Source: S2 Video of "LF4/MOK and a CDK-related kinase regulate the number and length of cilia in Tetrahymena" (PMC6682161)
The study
The authors use the ciliate Tetrahymena thermophila, whose locomotory cilia lie in longitudinal rows along the cell. They change the level of LF4A, a kinase of the LF4/MOK group, and examine cilia and intraflagellar transport (IFT), the motor-driven transport of protein complexes between the base and tip of a cilium.

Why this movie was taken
It is the wild-type control for a companion movie of a cell overproducing GFP-LF4A. One live cell expresses GFP-DYF1 (DYF1/IFT70, a protein of IFT subcomplex B), a reporter of IFT; bright signal is GFP. The reporter is driven by the cadmium-inducible MTT1 promoter, and the cell had been treated with Cd2+ for 3.5 hours. It was imaged by total internal reflection fluorescence microscopy (TIRFM), which shows only what lies close to the coverslip. Single greyscale panel, 295 frames, played at 3 times real time. No clock or scale bar is printed; frame interval and pixel size are not given.

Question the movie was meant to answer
Where is GFP-DYF1 in the cell and its cilia, and does the signal in the cilia change position over time and, if so, in which directions and how often?

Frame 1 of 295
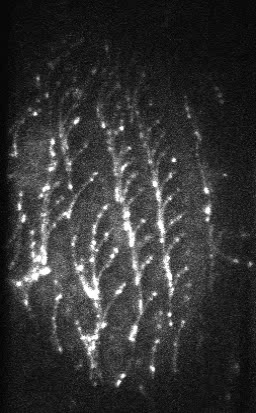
This Tetrahymena cell carries its locomotory cilia in longitudinal rows, each cilium an axoneme of microtubules growing from a basal body in the cortex. Cilia make no protein of their own, so IFT must supply them: kinesin-2 normally hauls trains of IFT-A and IFT-B complexes to the tip with cargo such as tubulin, and dynein-2 brings the trains back. GFP-DYF1 marks IFT-B, so it should report trains moving in either direction, as well as complexes waiting at the base or turning around at the tip. In Chlamydomonas, losing LF4 makes cilia too long and raises IFT entry (PMC7017341); this wild-type cell shows the transport against which excess LF4A will be compared.

The reporter has already entered the cilia. Thin, curved cilia branch at regular intervals from the rows, and GFP-DYF1 forms separate spots along them, as expected if IFT-B is packed into trains. Several cilia also hold a spot at the far end, possibly trains turning around. The bright rows are probably IFT-B pooled at basal bodies plus overlapping cilia, while faint haze suggests a cytoplasmic reserve. Nothing labels the anterior. A dense bright patch at one margin, where two rows stop, may be the oral apparatus, which would make the cilia lean toward the posterior. One frame cannot tell moving trains from stalled ones, or give their direction.

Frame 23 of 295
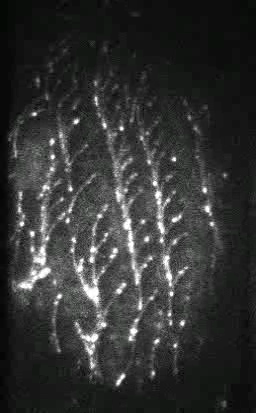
IFT-B is already travelling toward the base in several cilia that themselves hardly move, which is what dynein-2 transport along a fixed axoneme should look like. In the long cilium, the lower of two distal GFP-DYF1 spots creeps baseward by rather less than a tenth of the shaft, and similar slow shifts occur in the left branch of the bright junction below the curved cilium and in short cilia on the row to the right. In the junction's right branch a mid-shaft spot waits, then starts baseward several times faster. Trains in one cell can therefore return at different speeds.

Tips behave differently. The tip spot of the long cilium brightens and then dims, and one cilium on the row to the right gains a bright spot near its end. Arrival and remodelling of trains would explain this, but I can follow no train outward to either tip.

The bright rows and junctions persist, consistent with a standing IFT-B pool at bases. The spotted cilium projecting beyond the cell edge disappears, more likely by leaving the thin illuminated layer than by losing its IFT.

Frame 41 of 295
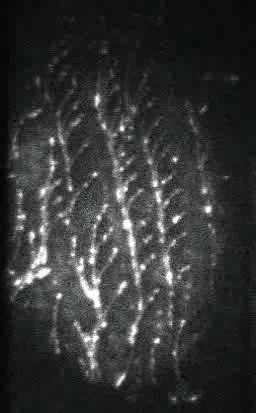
IFT-B now moves both ways, in different cilia. A faint GFP-DYF1 spot leaves the bright basal junction around frame 30 and advances outward along the lower shaft of its left branch, probably a kinesin-2 train. In the right branch, the fast baseward spot nears the base, and a second spot begins to leave the distal shaft at the end of the interval. In the long cilium the lower distal spot continues its slow baseward creep, so I am following one train, probably dynein-2 driven.

The tip of the long cilium brightens again above that spot. No spot is seen travelling up to it, so small or faint trains may be delivering IFT-B, or material already there is being condensed; the outline hardly changes, so a bend out of the illuminated layer is less likely.

Other tips differ: a short cilium on the row to the right stays bright throughout, holding a standing IFT-B pool or being refilled as fast as it empties.

The row-associated pools persist. Spotted streaks appearing beyond the cell margin are probably moving cilia entering the illuminated layer, not IFT events.

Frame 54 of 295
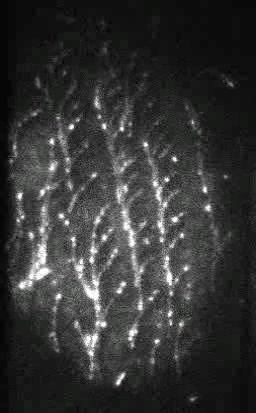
Transport in both directions continues, and now one cilium at a time can be read. In the long cilium, the spot below the tip is the same one that has been creeping down since the start, and it moves a further tenth of the shaft toward the base while the tip spot persists: a return train, probably dynein-2 driven. In the left branch of the basal junction the outward train climbs steadily, and in the curved cilium a mid-shaft GFP-DYF1 spot also shifts tipward, both probably carried by kinesin-2. The junction's right branch does the reverse, with its distal spot descending.

The two-spot cilium, near the end from which the cilia lean away, resolves an elongated distal signal into an outer and an inner spot, and the gap widens slightly as the shaft holds its line. Part of the distal IFT-B has probably begun to return, although two neighbouring trains could look similar.

Cilia load and unload out of step, as expected if each runs its own IFT cycle. Row-associated pools remain.

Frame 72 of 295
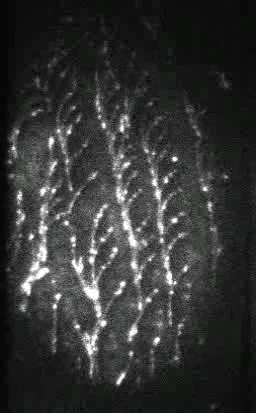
A tipward train now moves clearly in the strongly spotted, curved cilium beside the long one: a GFP-DYF1 spot that had been near mid-shaft climbs the distal shaft, which breaks up into spots running to the tip. Kinesin-2 loading of that segment is the likely cause, and the steady climb makes mere settling toward the coverslip unlikely. In the left branch of the basal junction, the outward train slows and stops about a third of the way up, at a bright stationary spot.

Return transport continues elsewhere. The long cilium's train passes mid-shaft and keeps going toward the base, and the right branch's train follows at a similar pace. In the two-spot cilium part of the inner signal keeps edging baseward while the outer spot stays put, so a small train may be leaving a larger store.

Not every lost spot is IFT. Beside the base of the long cilium, a bright spot gives way to a thin line, probably another cilium changing its angle. On the row to the right, one cilium loses its tip spot while more of its curved shaft becomes visible, so unloading and movement are hard to separate. The row pools persist.

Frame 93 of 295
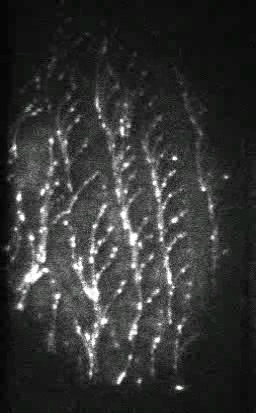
The long cilium's tip empties while its earlier train reaches the proximal half and stops. The tip GFP-DYF1 signal falls by about half and a fainter spot separates from it and moves slowly baseward, so tip IFT-B is probably leaving as a small dynein-2 train rather than all at once. The first train, followed down from near the tip, pauses at about two-fifths of the shaft from the base around frame 85. Not every stationary spot is therefore a pool; some are paused trains.

The curved cilium does the opposite. The train that climbed its distal shaft reaches the tip region, which stays bright to the end of the interval. A long cilium at the end of the right-hand rows also sends one spot outward along its shaft, starting near frame 73. Both are probably kinesin-2 runs.

The right branch of the basal junction keeps returning its load, and the two-spot cilium retains both distal spots with only a little signal shed baseward. Cilia remain out of step. Streaks outside the margin probably come from moving cilia.

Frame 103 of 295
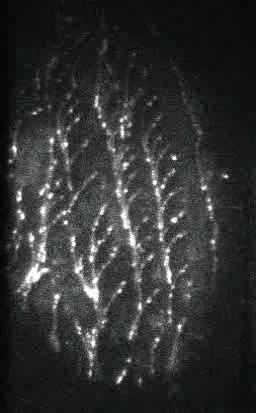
The long cilium is between movements rather than reloading from its base. The proximal GFP-DYF1 spots are a train paused about two-fifths of the way up and a stationary spot lower down, while a fainter return train creeps down the distal shaft; no spot moves outward. A string of spots on a shaft can thus be made of halted return trains and need not mean new kinesin-2 entry.

Outward runs do occur in other cilia. In the left branch of the basal junction a spot advances through the middle of the shaft, and the long cilium at the end of the right-hand rows moves its spot toward the tip. The junction's right branch continues to return its train toward the base.

The bright pool at the base of the two-spot cilium falls sharply near the end of the interval. Signal and haze across the whole cell begin to dim in the same frames, so a small change in illumination or in the cell's contact with the coverslip is a likelier cause than release of IFT-B into the shaft. At the end the cilia lean away from, one cilium blurs sideways, which is ciliary movement.

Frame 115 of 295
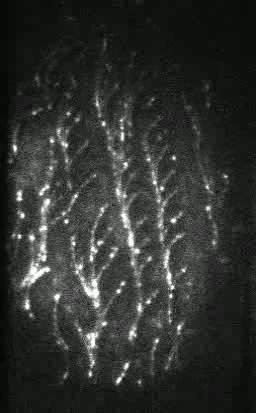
A train in the long cilium stays paused: the GFP-DYF1 spot about two-fifths of the way up brightens and becomes the clearest on the shaft, shifting outward by hardly more than its own width. It is the return train followed down from the distal shaft, so its prominence does not show fresh loading. A second, fainter return train continues down the distal half.

In the short cilium between the curved cilium and the central row, the distal spot dims early and stays faint, while the spot nearer the base makes a brief outward hop and then drifts baseward again. Hesitation and reversal of this kind may reflect a train with both motors attached, or a small movement of the shaft. Part of the tip dimming coincides with dimming of the whole cell, so real unloading is only possible.

The two-spot cilium sharpens again into two spots with a steady gap, and its bright base returns, so the pool was not lost. The basal junction's right branch brings its return train almost to the base. A spotted, curved cilium appears near the cell margin and another swings its free end, both ciliary movement.

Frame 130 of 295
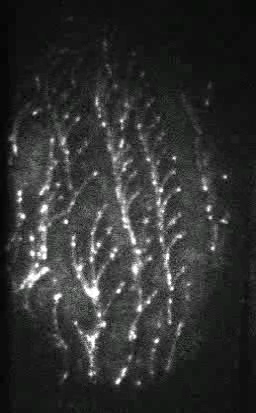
The long cilium resumes returning IFT-B while its tip refills. The paused GFP-DYF1 train restarts near frame 117 and moves toward the base, and the second train above it accelerates through mid-shaft. Meanwhile a tip spot appears and becomes bright within about ten frames, then persists. I see no single train travel up to it, so faint trains, condensation of diffuse IFT-B, or slight settling of the tip could all contribute. Loading and unloading thus overlap in one cilium.

A clear outward run begins in a cilium in line with the central row, at the end the cilia lean away from. Near its base a returning spot merges with others, and a smaller spot then leaves toward the tip, probably on kinesin-2. Whether returned IFT-B was reused directly cannot be told.

On the row to the right, one cilium gains a bright distal spot within a frame or two; so abrupt a gain is more likely the tip settling into the illuminated layer than transport. On the left, a spotted cilium blurs and vanishes, probably by swinging away. The central row's signal breaks into spots at the end, perhaps because an overlapping cilium moved.

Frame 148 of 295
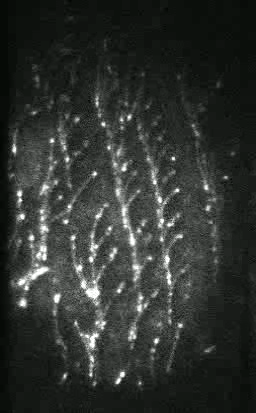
The long cilium shows a full-speed return run. One GFP-DYF1 spot moves baseward in every few frames, from about mid-shaft to the proximal quarter, while the tip spot stays bright and the shaft holds its line. It is the train already followed from the distal shaft, so dynein-2 driven return is now well supported, with a slow start and a faster run.

The cilium in line with the central row, at the end the cilia lean away from, gives the matching outward case: a separate small spot climbs from near its base over roughly half the shaft, as a kinesin-2 train should. Trains therefore run in both directions in the same cell at the same time.

Elsewhere movement is slower. The curved cilium's subterminal spots drift slightly baseward. The short cilium next to it gains signal along its shaft while its proximal spot moves toward the base, so not all of its spots are new loading. The two-spot cilium keeps its distal signal.

The central row becomes more continuous again, making lasting loss of IFT-B from its bases unlikely. The bright spot near the left margin is probably a moving cilium.

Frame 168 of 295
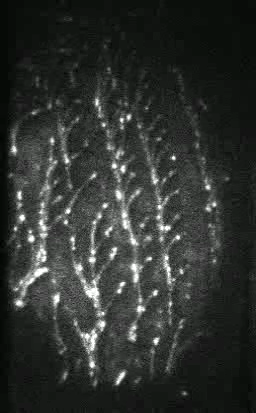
The return train in the long cilium completes its journey: it slows over the last stretch and stops just above the base, where its GFP-DYF1 signal stays. Slowing on arrival fits a train queuing or coming apart near the transition zone, so the loss of movement does not weaken the case for dynein-2. The tip spot remains bright until the last frames.

In the short cilium beside the curved one, the proximal spot also runs baseward and merges into the row. Its proximal shaft clears because a train left toward the base, while a small distal spot grows and edges outward. Similar return runs reach or approach the base in the two-spot cilium, whose distal store is unaffected, and in a cilium on the central row.

The outward train in the cilium at the far end of the central row reaches the bright signal near its tip, completing one tipward run.

On the row to the right, one tip dims while another cilium gains a bright spot, so cilia remain out of step. The arc at the left margin is probably a cilium swinging close to the coverslip.

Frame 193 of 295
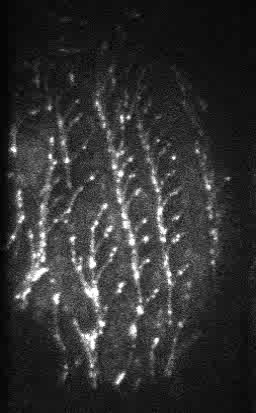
One train arrives and another departs in the two-spot cilium. A GFP-DYF1 spot reaches its base, and from about frame 182 a separate spot leaves the base and starts outward along the otherwise dim shaft, probably on kinesin-2. The close timing suggests that returned IFT-B might be reused, but the pool there is too bright to show whether it is the same material. The distal store meanwhile stays in place. The cilium at the far end of the central row also launches a second outward train, and several cilia elsewhere return spots to their bases.

The long cilium's distal spot dims and recovers, and afterwards lies a little short of its former place, the shaft keeping its line. The whole field blurs for several frames around frame 170, so the dimming is mostly focus; the small baseward shift is real and may be the start of return. A faint spot advances through mid-shaft, possibly a weak outward train.

The curved cilium keeps its tip and shaft spots while the bright spot near its base enlarges as a return train reaches it, so IFT-B is probably collecting there on its way out. The left marginal arc fades, probably as that cilium lifts away.

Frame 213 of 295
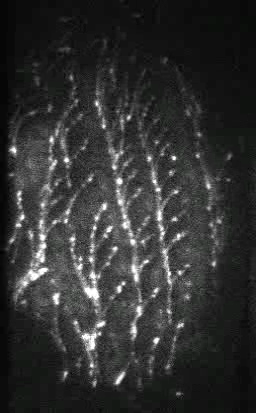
Trains move in both directions within the curved cilium. The enlarged GFP-DYF1 spot near its base runs steadily baseward to the bright junction, a return train probably drawn by dynein-2. At the same time a spot on the distal shaft climbs tipward, crossing other spots that drift down, so kinesin-2 and dynein-2 traffic probably share one axoneme.

The two-spot cilium gives the best outward run so far. The spot that left its base advances at an almost constant rate through mid-shaft and nears the distal store by the end, with the shaft stationary. The left branch of the basal junction also carries a spot outward, and in the cilium at the far end of the central row another outward train reaches its destination.

In the long cilium, the distal spot flickers and hardly moves, while two faint spots pass in opposite directions nearer mid-shaft, one slowly baseward and one outward.

Return runs continue in other cilia. Longer shafts appearing on the rows to the right, and the shifted cilium at the left margin, suggest ciliary movement.

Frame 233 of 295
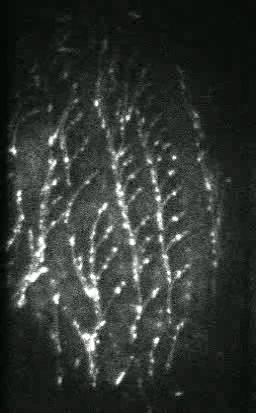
The outward train in the two-spot cilium reaches the distal store. GFP-DYF1 closes on the inner spot near frame 224 and merges with it, so the run can be followed from just above the base almost to the end. The outer spot meanwhile weakens as the inner one grows, and the combined signal sits slightly farther baseward. Arrival of kinesin-2 cargo and repackaging of the tip store for return probably overlap here.

The left branch of the basal junction also finishes an outward run: its climbing spot joins the distal chain, leaving one large distal signal above a smoother shaft. The curved cilium's outward train approaches its tip. Its right branch does the reverse, with spots moving toward the base.

In the long cilium the distal spot moves slowly baseward, with a thin shaft visible beyond it, so return is probably beginning.

Near the end the cilia lean away from, an outward and a returning spot cross in one cilium. The central row breaks open, with strands veering aside, then rejoins within a few frames. That is too fast and complete for pool turnover, so overlying cilia probably contribute to its brightness.

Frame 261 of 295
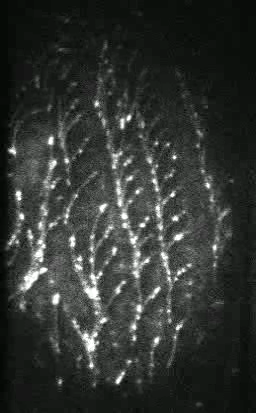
The long cilium returns its whole distal load. The GFP-DYF1 spot, already short of the tip, moves baseward in nearly every frame, slowly at first and then faster, covering about a quarter of the visible shaft to reach mid-shaft. The shaft keeps its line, and the part beyond the spot stays thin and dim. Dynein-2 transport is the likely cause, as in this cilium's earlier run from the distal shaft to the base.

In the curved cilium, the outward train ends its climb and merges into one large tip signal above a smoother shaft. In Chlamydomonas, arriving trains split and mix at the tip before return trains form (PMC5662288), which would look like this. The junction's right branch keeps returning a train through mid-shaft while its tip signal remains bright and begins to lengthen. A third outward train leaves the base of the cilium at the far end of the central row.

The two-spot cilium does not empty: its signal spreads into a streak back toward the tip. A strand vanishing from the left side and a cilium appearing beyond the opposite margin are probably ciliary movement.

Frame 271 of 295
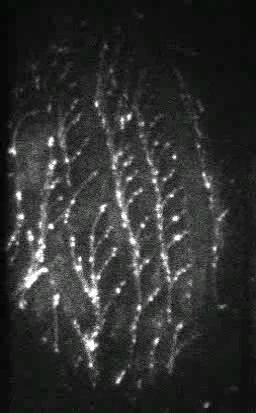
The long cilium's return train keeps moving, from about mid-shaft to two-fifths of the way from the base, and the shaft beyond it stays dim. In the right branch of the basal junction another GFP-DYF1 train nears the base as its tip signal divides into two small spots. Remodelling of tip material into trains would fit, but the whole cell dims by roughly 15% in these frames, so the apparent shrinkage of tips is partly a change in illumination or contact and not unloading.

In the cilium at the far end of the central row, an outward train passes a returning one and continues toward the tip, again showing both directions on one axoneme. A cilium based on the central row starts a spot baseward from its distal half.

The two-spot cilium condenses its distal signal to a compact spot short of the tip, which hardly moves. Its base dims far more than the rest of the cell, perhaps because that region lifts slightly.

A shaft near the end of the rows on the right appears doubled, more likely ciliary movement or overlap than transport. The row pools persist.

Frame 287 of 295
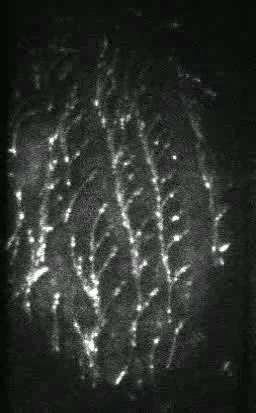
Dynein-2 probably brings the load of the long cilium most of the way home: the GFP-DYF1 spot passes continuously from two-fifths of the shaft to just above the base, where it joins a spot already standing there. The shaft keeps its line and ends smooth and dim toward the tip. Because the spot is tracked throughout, this is a return run, though its final fusion with the standing signal hides what becomes of it.

The right branch of the basal junction also delivers its train close to the base, while its tip keeps a compact spot that dims but does not disappear. Cilia on the central row and beside the curved cilium return smaller spots. In the cilium at the far end of the central row, the outward train reaches the signal near the tip.

The compact spot in the two-spot cilium dims and spreads at the end, as expected if stored IFT-B is being released. On the row to the right, one cilium brightens distally without any spot moving up its shaft, so its loading is uncertain.

Two neighbouring bright spots on that row never move, probably standing pools. The doubled shaft is single again, confirming movement or overlap, and a bright cilium swings in at the margin.

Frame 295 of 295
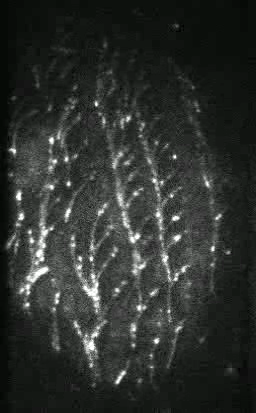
Return transport continues to the last frame. In the right branch of the basal junction the GFP-DYF1 train followed for many frames arrives at the base, and a second spot descends behind it, while the tip spot, never fully lost, brightens again. Brightening without a train seen climbing to it could be repackaging of IFT-B already at the tip as well as new kinesin-2 delivery. A cilium based on the central row also brings its spot nearly home. On the row to the right, the distal streak shows separate spots that hold their places.

In the long cilium, the proximal load stays just above the base, lengthening into a streak, and the distal shaft remains dim. If this is returned IFT-B, it has not been seen to enter the basal pool. The bright right-row spots and the basal pools persist. The bright cilium at the margin disappears in the last sample, probably by swinging away.

Overall, IFT-B in this wild-type cell combines lasting pools with asynchronous traffic in both directions: separate spots have moved outward and baseward along stationary shafts, sometimes within one cilium.

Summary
Cilia cannot make protein, so IFT must supply them: kinesin-2 is known to carry IFT trains to the tip and dynein-2 to return them. GFP-DYF1 reports the IFT-B part of those trains. From frame 1 this wild-type Tetrahymena cell held IFT-B as spots along cilia, at many tips, and in bright pools along the ciliary rows that lasted to frame 295. Spots moved both ways along shafts that held still. The long cilium returned one train from near its tip by frame 85, where it paused until about 117, another from its distal shaft to just above the base (about 75–165), and its whole distal load (about 230–285). The two-spot cilium sent one train from its base to its distal store (about 182–224). The curved cilium carried trains in both directions at once (193–213). Cilia loaded and cleared out of step. Brief dimming of the whole cell (about 99–107 and 264–275), blur near 170, and swinging cilia mimicked some gains and losses.

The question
The movie answers most of it. GFP-DYF1 lies in spots along cilia, at or near tips, in bright pools along the rows that probably include basal bodies, and as faint cytoplasmic haze. The ciliary signal does change position, in both directions. Along 19 cilia followed frame by frame, about a dozen tipward runs and more than twenty baseward runs could be traced. Tipward runs were usually fainter and faster: at the rates seen, one would cover the long cilium's visible shaft in roughly 60–170 frames. Most baseward runs were slower and many paused; the fastest would need about 70 frames, the slowest several hundred. That is about one tipward run and one to two baseward runs per cilium over the clip, a minimum because faint, fast trains may be missed. Frequencies per second and speeds cannot be given without a frame interval and scale. The direction of motor use is inferred, since no motor is labelled.

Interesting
1. Neighbouring cilia loaded and cleared out of step. Each base may control IFT entry locally, although random train arrival would look the same. I am fairly sure of the asynchrony, not its cause. Kymographs of many cilia, cross-correlated along each row, would test it.

2. Return was slow, and IFT-B lingered. The two-spot cilium kept a distal store throughout, even as a train arrived and others left. In Chlamydomonas, trains split and mix at the tip before return trains form (PMC5662288), so the store may be a remodelling zone; paused trains, or reporter made in excess, could also linger. Bleaching the tip and measuring recovery, with a dynein-2 marker, would separate these.

3. The row pools persisted while ciliary loads changed, though overlapping cilia contribute to their brightness (frame 233). In Tetrahymena cilia bleached together with their basal pools, the GFP-DYF1 pool refilled from the cell body and unbleached trains then entered (PMC5451262), so the pools here probably feed the cilia. Return and departure came close together at the base of the two-spot cilium (about 182–190). Photoactivating DYF1 in one cilium could show whether returning IFT-B is reused.

